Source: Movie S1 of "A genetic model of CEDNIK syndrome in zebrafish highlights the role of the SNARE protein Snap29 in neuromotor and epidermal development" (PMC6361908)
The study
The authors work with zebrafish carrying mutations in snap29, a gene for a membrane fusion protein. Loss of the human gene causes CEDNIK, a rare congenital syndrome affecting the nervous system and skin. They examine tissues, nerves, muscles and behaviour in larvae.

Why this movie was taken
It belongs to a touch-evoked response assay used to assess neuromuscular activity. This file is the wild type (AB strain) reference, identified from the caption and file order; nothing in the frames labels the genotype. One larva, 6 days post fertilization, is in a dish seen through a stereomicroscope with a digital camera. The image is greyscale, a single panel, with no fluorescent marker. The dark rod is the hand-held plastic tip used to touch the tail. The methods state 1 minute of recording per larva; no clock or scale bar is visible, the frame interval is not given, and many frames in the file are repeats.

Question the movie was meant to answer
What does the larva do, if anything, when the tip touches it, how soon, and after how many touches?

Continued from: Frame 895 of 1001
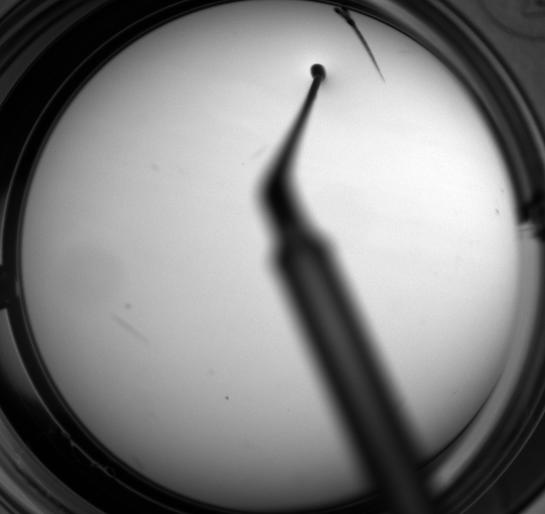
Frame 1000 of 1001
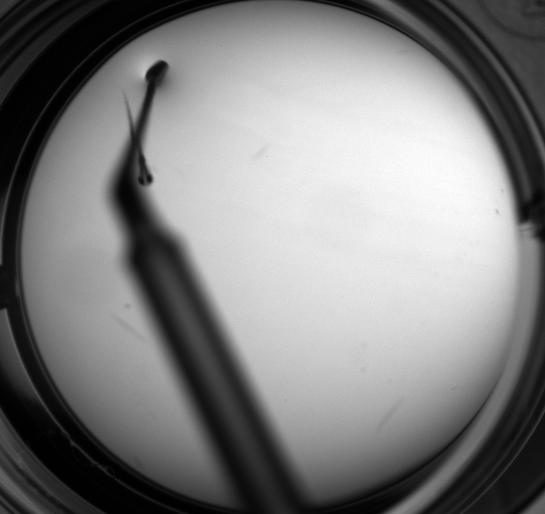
The larva ends the trial still swimming away from the tool, so transmission from skin to muscle has survived repeated use without visible failure. As it rests facing the rim, the tip reaches the left of its tail end, and in the very next view the body is thrown into a deep C-shaped bend with the head swung left along the wall. The bend began within one interval between views, about 0.12 s if the file spans one minute. The turn is toward the tool's side, where the way was open.

The larva then slides about half a body length further. With the tool over its tail and rear trunk for roughly ten views, it barely shifts, so prolonged contact at the rim again releases little. It goes on along the wall in moves of well under one length, until the tip overlies its tail once more and it bends away from the wall and swims a little over one length into open water.

The wall is now behind it and its heading has swung left by roughly 160° in all, the reverse of its earlier right-turning circuit. Wall guidance explains both directions better than a one-sided weakness of nerve or muscle.

It finishes straight, both eyes visible; the shaft overlaps its trunk without proving contact. This wild-type larva therefore escapes repeatedly, sometimes within one view of an apparent touch and sometimes only after contact lasting several views.

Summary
A touch on the tail or trunk excites skin sensory neurons. From other work, these drive hindbrain reticulospinal and spinal circuits, and motor neurons then contract the flank muscle through SNARE-dependent synapses. The movie shows only the behavioural output. Times are frame numbers, because there is no clock; if the file spans the stated one-minute recording, two frames are about 0.12 s.

The larva rests upright and straight at frame 1. At 37, as the tip reaches its tail, it is thrown into an S-bend and turns away by about 100°; several more bouts follow by 127. Before 214 it tolerates the tip against its tail for about eight views (187–201), then escapes. Between 217 and 244, facing the rim, it moves little despite several apparent contacts. Strong swims return by 259 and 339. From about 357 to 769 it mostly circles with the wall on its left, advancing about nine to ten body lengths between 583 and 709. Between 769 and 895 it makes large turns in more open water, and at 903 a deep C-bend; it is still swimming near the end. Sensory, motor and muscle function therefore persist without visible failure. Each bout lasts only a few views and ends in rest.

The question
The movie answers largely, but not to the millisecond. The larva swims away with an S-shaped or C-shaped bend, typically one to one and a half body lengths per bout (up to about two and a half), and then rests. Approach alone often evokes nothing (247, 346, 583), while a few bouts start with the tip far off (77, 309, 771) and may be spontaneous or visual.

How soon: in the quickest cases the tip reaches the skin in one view and the bend or turn shows in the next (35–37, 745–747, 827–829, 901–903), so the delay is at most about 0.12 s if the one-minute assumption holds. True latencies of tens of milliseconds or less cannot be resolved, and overlap from above does not prove contact.

How many touches: one apparent contact can suffice, as in those cases. At other times contact lasted several views before the swim (187–201, 279–285, 325–337, 717–725, 835–845, 859–871), or gave only small moves at the rim (219–239, 917–937).

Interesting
First, responsiveness varied within one fish: some touches acted at once, while steady pressure that visibly deformed the tail was tolerated for many views and followed later by a full escape. This could reflect light contact, sensory endings that respond to movement more than to steady pressure, obstruction by the rim, or a changing circuit threshold; lasting habituation seems unlikely. Confidence is high for the pattern, low for the cause. Calibrated brief and sustained touches filmed from the side would separate these.

Second, turn direction depended on the wall. In open water the larva turned away from the touched side (37, 203, 847, 873), as in trunk touch of younger larvae [PMC4904276]. Beside or facing the wall it turned toward the open side even when the tool was there (69, 829, 903), or followed the rim. Confidence is moderate; when the tool lay over the head or whole body (155, 795) the touched side is unclear. Touches on both sides in a wide arena would test it.

Third, some tail and trunk touches gave nearly straight escapes (339, 747), whereas the shaft beside the head preceded a reversal of about 170° (97). This fits work in younger larvae, where more anterior skin neurons evoke larger turns [PMC4904276]. Confidence is low, since tail touches also gave large turns (37, 203) and the very first bend usually falls between views. High-speed filming with Mauthner calcium imaging or ablation would test this.

